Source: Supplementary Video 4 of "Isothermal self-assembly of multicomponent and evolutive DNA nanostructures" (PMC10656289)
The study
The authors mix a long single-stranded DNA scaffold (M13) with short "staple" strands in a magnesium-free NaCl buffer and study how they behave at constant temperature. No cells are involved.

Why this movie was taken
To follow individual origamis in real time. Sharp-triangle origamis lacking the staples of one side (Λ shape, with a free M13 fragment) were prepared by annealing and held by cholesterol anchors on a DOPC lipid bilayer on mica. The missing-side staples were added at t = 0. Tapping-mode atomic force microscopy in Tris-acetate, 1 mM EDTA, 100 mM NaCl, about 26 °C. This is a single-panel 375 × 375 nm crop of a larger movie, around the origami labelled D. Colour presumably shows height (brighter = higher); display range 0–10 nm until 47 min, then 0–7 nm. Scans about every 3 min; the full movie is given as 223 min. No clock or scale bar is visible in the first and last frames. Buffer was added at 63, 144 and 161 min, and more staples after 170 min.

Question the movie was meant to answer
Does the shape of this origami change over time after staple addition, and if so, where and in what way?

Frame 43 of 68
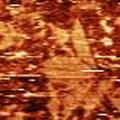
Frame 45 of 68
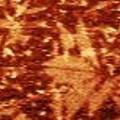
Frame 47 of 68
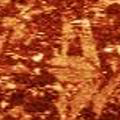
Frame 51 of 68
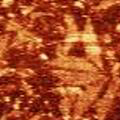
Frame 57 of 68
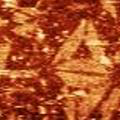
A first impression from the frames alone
The strand's foothold moves outward along the lying arm to its free end. Seen: the lower end of the strand first points to about the middle of the lying arm's inner edge (41), meets the arm somewhat short of its free end (45-47), lies nearer that end (50-54), and coincides with it once the broad side is present (56-57). Inference: the first lasting contact is probably not the correct joint but a misregistered or partial one that is shifted step by step, as staple exchange or branch migration could do. Alternatively, the foot only looks displaced because the outermost part of the side was still thin and unresolved, and it filled in outward. Either reading makes the route more specific than 'anchored, then closed'.

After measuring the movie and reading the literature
DNA triangle's last side swings in, then fills
In one DNA triangle, the half-built third side swings until its lower end sits where the finished side's inner corner will be, and stays there for about half an hour until the missing outer corner appears between two scans, so the contact does not creep along the arm to its free end.

This concerns one molecule and one event; staple subsets, the test that would settle the mechanism, cannot be run from movies. The first reader saw the lower end of the new third side creep outward along the lying arm to its free end, and suspected a wrong joint shifted step by step. I registered the frames on the lying arm and its neighbour, repeated this on the other arm, and measured the strand.

Half of the movement is real. In frames 38-42 the strand lies tilted about 37 degrees with its lower end near the middle of the arm. By frame 48 it has turned to about -20 degrees and the lower end has moved about 12-13 pixels, or 40 nm, outward. The midpoint hardly moves and the top goes the other way, so this is a turn rather than a slide. Streaked scans at 137-141 min and a buffer addition at 144 min fall within it, so handling may have triggered it.

The other half is not a moving foothold. The strand's inner edge stands at x = 74.0 +/- 0.9 in frames 46-55 and 73.75 +/- 0.75 after closure. A slight outward trend, about 2 pixels in total, speaks mildly against complete rest. A separate stub nearer the free end is present from about frame 40, before the strand arrives. The outer region then brightens from 0.57 to about 0.93 of the arm at frame 56, under both registrations. Arrival at the free end is therefore the appearance of a missing corner, as in the reader's own alternative.

The design makes this ordinary: four separate links join the missing side to one neighbour, from inner to outer corner, so a correct inner joint must lie short of the free end. I prefer swing, rest at the inner corner, then outer filling (about 0.75). That the end is bonded there is inference. Whether the outer corner folded or settled at frame 56 is untested, since this side has no anchor, and its timing after the extra staples is a single coincidence.

The paper prints these states in Fig. 4d and labels D outside-to-inside. Early folding of outer helices in the tilted strand is not excluded, but the lower part reached its inner place before its outer corner appeared, which qualifies the label for this molecule. Neither of the two other origamis (B, C) shows a swing. Simulations already describe partial bodies that order later. This is a modest refinement of a published pathway.

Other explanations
1. Misregistered contact shifted stepwise along the arm by staple exchange or branch migration (the reader's first choice). For: the lower end first lies about 40 nm from its final place, and a residual creep up to 6 nm is not excluded. Against: the motion is rotation, it has ended by frames 46-47, and contact at frame 41 may be mere overlap. About 0.1.

2. The outer corner was already folded but mobile and settled at frame 56. For: side A carries no cholesterol anchor, and the change takes one scan. Against: nothing decisive. About 0.3; it shares the same images as the best explanation.

3. Handling or tip force triggered the swing. For: streaked scans at 137-141 min, buffer addition at 144 min. Against: rotation continues over later scans. About 0.35, untested.

4. The extra staples after 170 min drove closure. For: closure at 181 min on the movie clock. Against: one event, no control. About 0.4, untested.

5. Drift artefact. Rejected: a second registration on the other arm gives the same late result, and differences of at most 3 px during the swing are far smaller than 12-13 px.

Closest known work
Nearest opened: PMC10656289 (source). Same molecule and frames, multiple pathways, D labelled outside-to-inside. Left as new: the measured swing, the fixed inner edge, and the late outer corner, in this one molecule.

PMC11001925 (passages opened): simulated folding zips to a loosely ordered partial body, then orders more slowly. Same: partial body first. Differs: simulation of other designs.

Abstract openings only, not opened: PMC9479157 (nucleation barriers), PMC12696799 (bulk folding and cooperativity), PMC9268156 (ready-made origamis on a bilayer by high-speed AFM), PMC7496922 (AFM tip effects on DNA origami). The source cites Lee Tin Wah et al. 2016 on folding pathways, not opened.

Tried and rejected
Threshold segmentation before frame 43 fails because the strand merges with bright scan lines. The ridge fit of a check was partly limited by a fence near x = 68, so its lower-end values in 48-55 were rechecked without limits. Single-frame peaks at row 55 are ambiguous in 38-40 and 42, so the early position rests on the fit and on frames 41 and 43. Frames 44 and 60 are streaked and unreliable. The stub's normalised height is too noisy to date its appearance. The arm tip fluctuates (x = 48-58), so registered position was preferred to a per-frame fraction. B and C were compared only by eye.

